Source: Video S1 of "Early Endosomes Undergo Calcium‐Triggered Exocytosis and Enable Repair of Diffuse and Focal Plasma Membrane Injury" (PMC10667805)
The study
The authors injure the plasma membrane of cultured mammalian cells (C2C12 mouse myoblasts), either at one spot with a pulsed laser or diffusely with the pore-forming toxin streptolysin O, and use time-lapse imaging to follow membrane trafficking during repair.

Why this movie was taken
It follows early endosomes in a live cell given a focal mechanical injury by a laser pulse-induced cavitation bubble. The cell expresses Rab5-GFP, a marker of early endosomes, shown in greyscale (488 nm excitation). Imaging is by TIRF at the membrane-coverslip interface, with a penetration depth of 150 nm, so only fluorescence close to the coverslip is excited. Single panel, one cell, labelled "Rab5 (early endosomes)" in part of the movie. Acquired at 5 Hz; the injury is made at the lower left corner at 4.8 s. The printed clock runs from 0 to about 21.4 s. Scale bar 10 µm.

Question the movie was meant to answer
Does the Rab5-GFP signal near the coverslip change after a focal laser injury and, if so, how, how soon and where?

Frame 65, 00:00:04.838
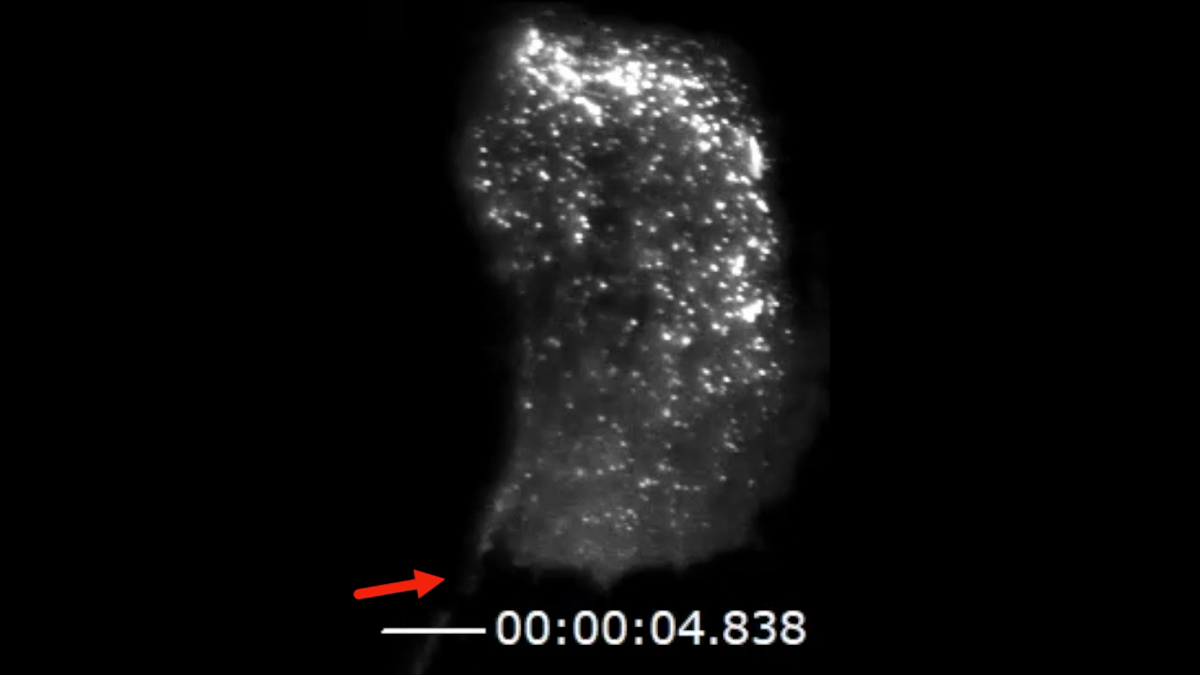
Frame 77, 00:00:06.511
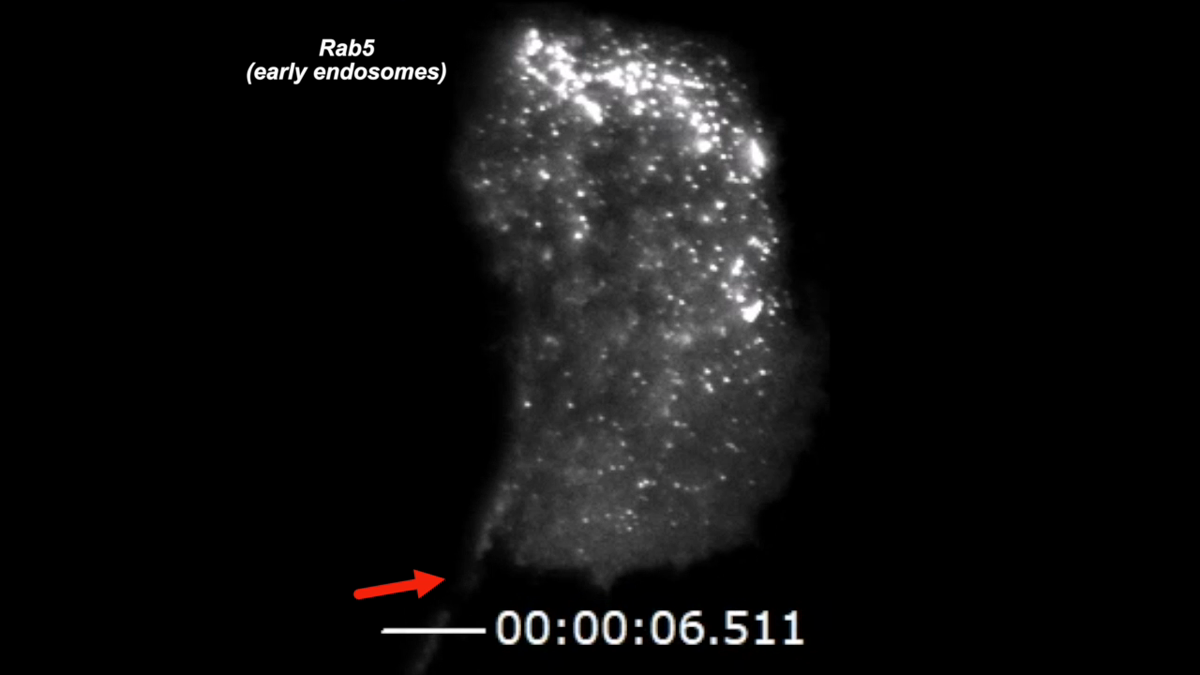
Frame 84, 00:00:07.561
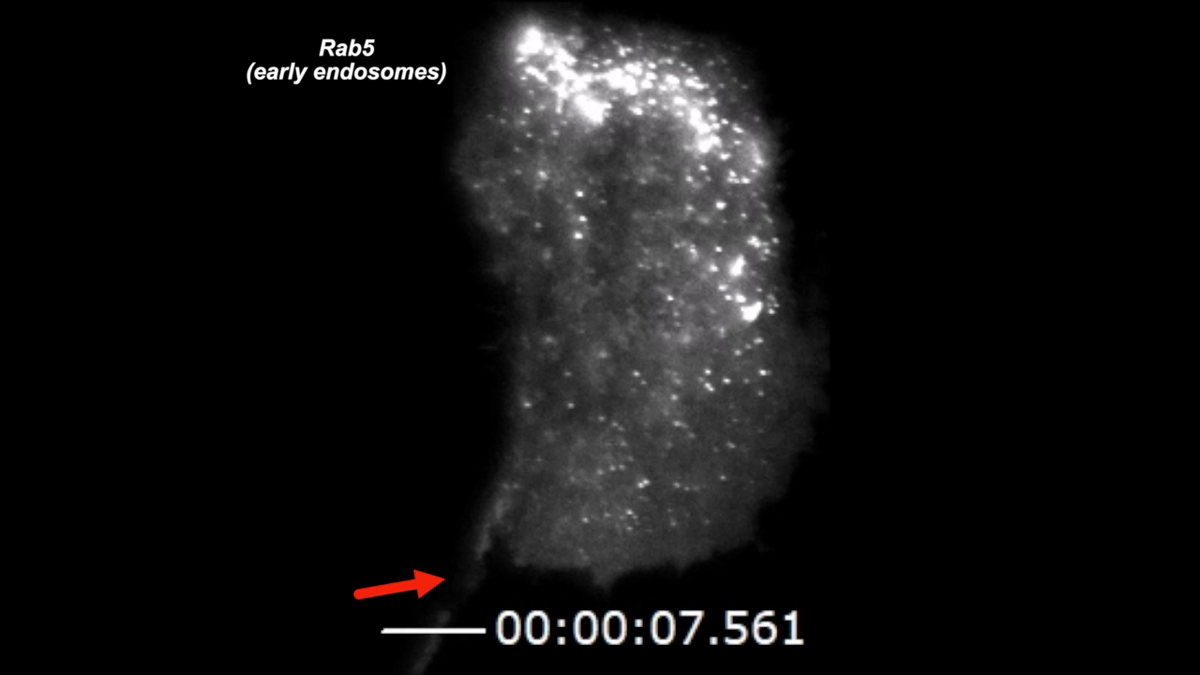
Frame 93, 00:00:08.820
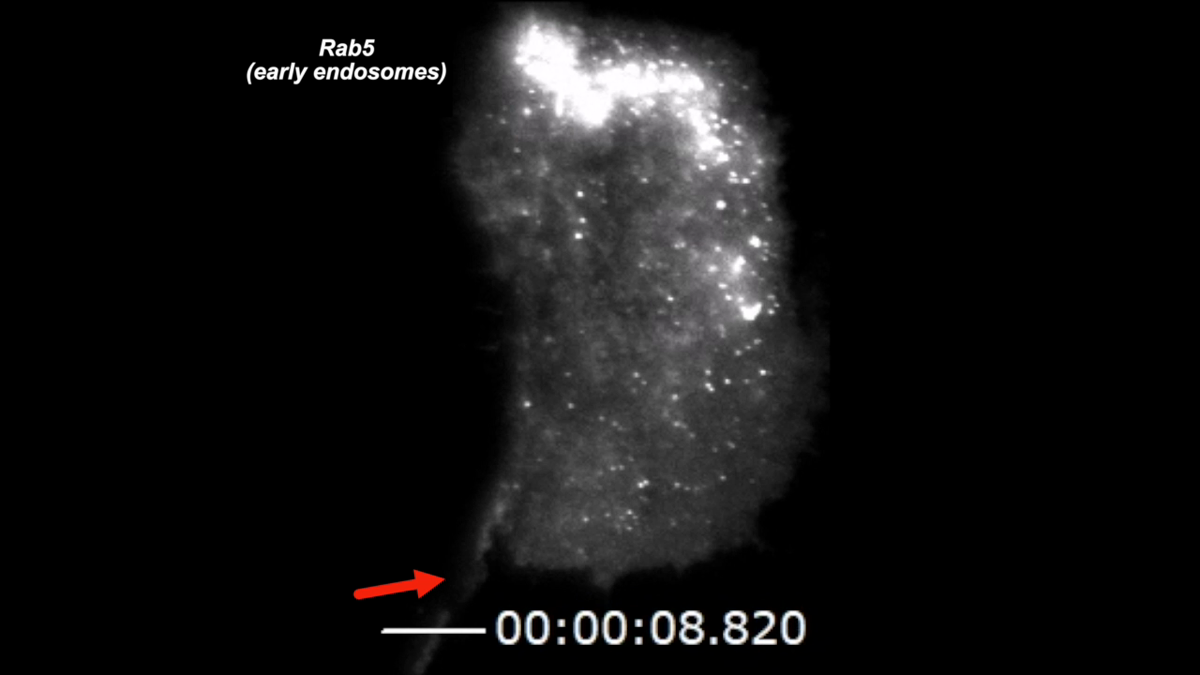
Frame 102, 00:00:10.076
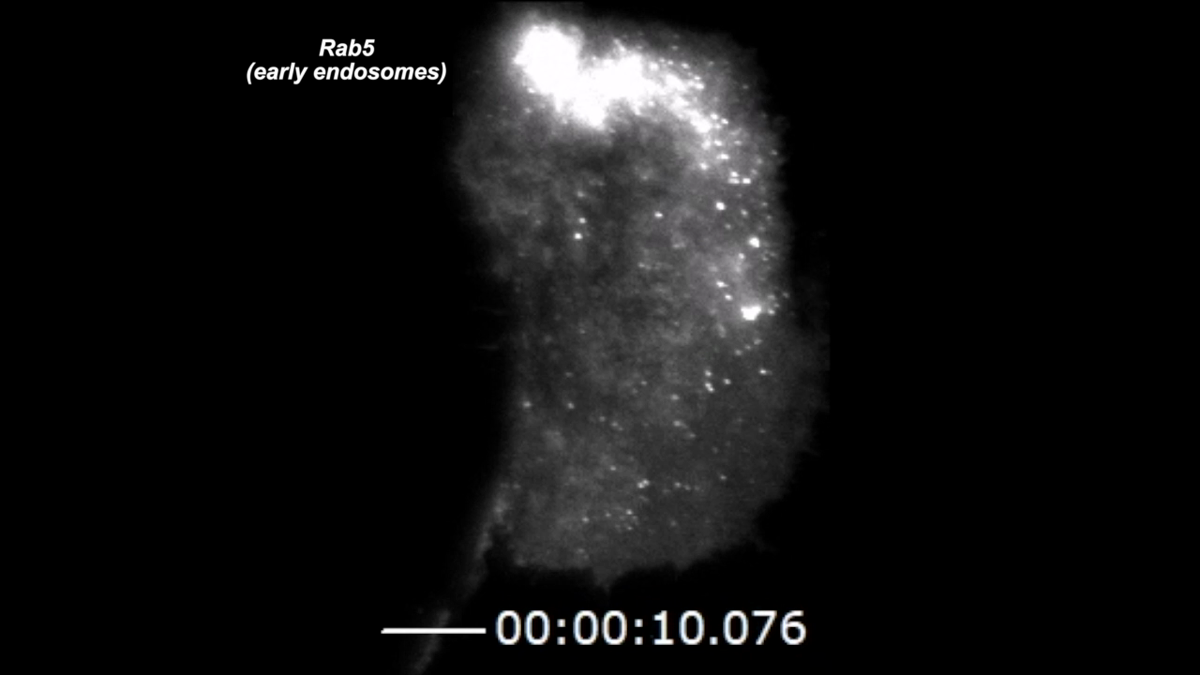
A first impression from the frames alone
A local tear is followed by fast, cell-wide loss of early endosomes from the basal cortex. Seen: Rab5-GFP puncta hold still in the 1.9 s baseline. After the tear, many fade in place far from the wound (clear by frame 77, extensive by frame 102), without streaming toward it. Diffuse Rab5 rises as they go, and other puncta stay sharp, which argues against defocus or bleaching. Inference: a spreading signal, probably calcium, makes early endosomes fuse with the plasma membrane or shed Rab5. Early endosomes would then be a rapid membrane source across the whole cell, not only a local patch. Retreat from the coverslip is not excluded.

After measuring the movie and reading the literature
Tearing one cell empties its surface-near endosomes
In the one wounded cell filmed, about three quarters of the early endosomes (302 of 400) had vanished in place from the surface touching the glass within about 7.5 s of a tear at one corner, up to about 60 µm away; the source paper already shows this in the same cell and reads it as endosomes fusing with the cell surface, which this movie alone cannot prove.

What could not be tested comes first. This is one cell, with no unwounded, missed-shot or calcium-free movie, no calcium signal and no lumenal cargo. The one fusion test the pixels allow gave no support for fusion.

What is seen is solid. After a tear at one corner, 302 of 400 Rab5-GFP spots lose more than half their amplitude by 12.4 s on the clock, against 1-4% over a 1.65 s baseline and 2-3% in a late 1.7 s window. Spots vanish in place, moving a median of 0.14 µm and not toward the wound. Survivors stay sharp and the image does not drift, so bleaching and defocus do not explain it. Loss reaches 50-55 µm (46 of 60 lost) and is less complete at 15-20 µm (11 of 21). Diffuse signal rises in mid-cell and the far lobe but not near the wound. Part of the response falls in a cut of about 3 s.

What it means is less settled. Calcium-driven fusion is the best reading, mainly because of the paper's other experiments: ionomycin, Rab11, VAMP3, dextran and dominant-negative Rab5, and a pH-sensitive cargo in another lab's HUVEC. In this movie only 9 of 121 isolated events brighten and spread, no more than null windows. Simulated fusion spots show that this test would catch slow spreading, but is nearly blind when Rab5 spreads at 1-3 µm²/s. It is equally negative for the ionomycin movie, 13 of 126. So slow-halo fusion of most endosomes is excluded, while fast-spreading fusion, Rab5 release and retreat cannot be told apart here.

My earlier hint of a front travelling from the wound is withdrawn. Mid-distance spots do go before far ones, but the near ones that survive the cut go last, and other analyses are null.

Little is new. Fig 3C is this cell, emptied throughout; the Discussion says endosomes fuse where they are rather than migrate. The paper's own average, about 40% lost by 30 s, is lower than in this cell. The nearest independent paper, PMC10161044, finds the same loss within 10 s but restricted to the wound's vicinity. What is left is a distance count in one cell that differs from HUVEC. Cell type, wound size or calcium load could explain it. Distance rings with a calcium indicator and lumenal cargo in many wounded C2C12 cells would decide.

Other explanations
1. Rab5-GFP released to the cytosol while vesicles stay (about 20%). For: no slow halo, local integral halves, transient diffuse rise; Rab5 is a peripheral, extractable protein (established). Against: VAMP3 and lumenal dextran also go in the paper. Not testable in this movie.
2. Retreat beyond the 150 nm TIRF field (about 12%). For: local integral halves without halo. Against: unmoved sharp survivors beside lost puncta, mid-cell diffuse rise, and loss by confocal in the paper (Fig 3K). Not excluded for a share of puncta; no widefield or confocal movie is supplied.
3. Whole-cell volume or shape change as main cause (about 6%); a likely contributor in the far lobe, which saturates and stays at 1.8-1.9x.
4. Bleaching, drift, defocus, display rescaling (under 2%): excluded by baseline and late retention, 0.6 px shift and stable survivors. Cytosol leak may explain the dim process and near-wound body, not distal in-place loss.

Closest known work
PMC10667805 (source, opened): same cell, same loss, same interpretation. Left over: only the count by distance.
PMC10161044 (opened at matched passages): nearest independent result. HUVEC laser wounds; Rab5, 2xFYVE and transferrin puncta vanish within 10 s; calcium- and VAMP2-dependent exocytosis shown with TfR-pHuji. Same compartment and speed; differs in that loss is restricted to the wound's vicinity in concentric rings, while in this one C2C12 cell it reaches 55-60 µm. Its lysosome exocytosis occurs near and far.
PMC11672324 (opened at matched passages): same group; early endosome exocytosis near the wound, then clathrin endocytosis there.
PMC439782 (search listing only, not opened): calcium-triggered lysosome fusion by TIRF.

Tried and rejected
Travelling front: withdrawn. For: 30-40 versus over 50 µm medians 7.0 and 8.4 s, p 0.001. Against: nearest tertile is the latest (9.5/7.0/8.3 s, same with three wound origins); all-distance rho 0.02 in unsaturated puncta; tiles rho 0.14, p 0.38; saturated puncta p 0.77. Near puncta present after the cut are survivors, so the near timing is itself biased.
Fixed-position timing rejected: puncta that moved in the cut count as lost.
Raw total intensity as in Fig 3D: confounded by diffuse rise from neighbours, so local background was subtracted. Finding the Fig 3D endosome: inconclusive, display saturation.
Halo test as proof against fusion: rejected after the positive control showed it blind at D 1-3 µm²/s.
A check ran out of memory; rerun as a check. A check found no direct precedent for calcium-driven Rab5 shedding.

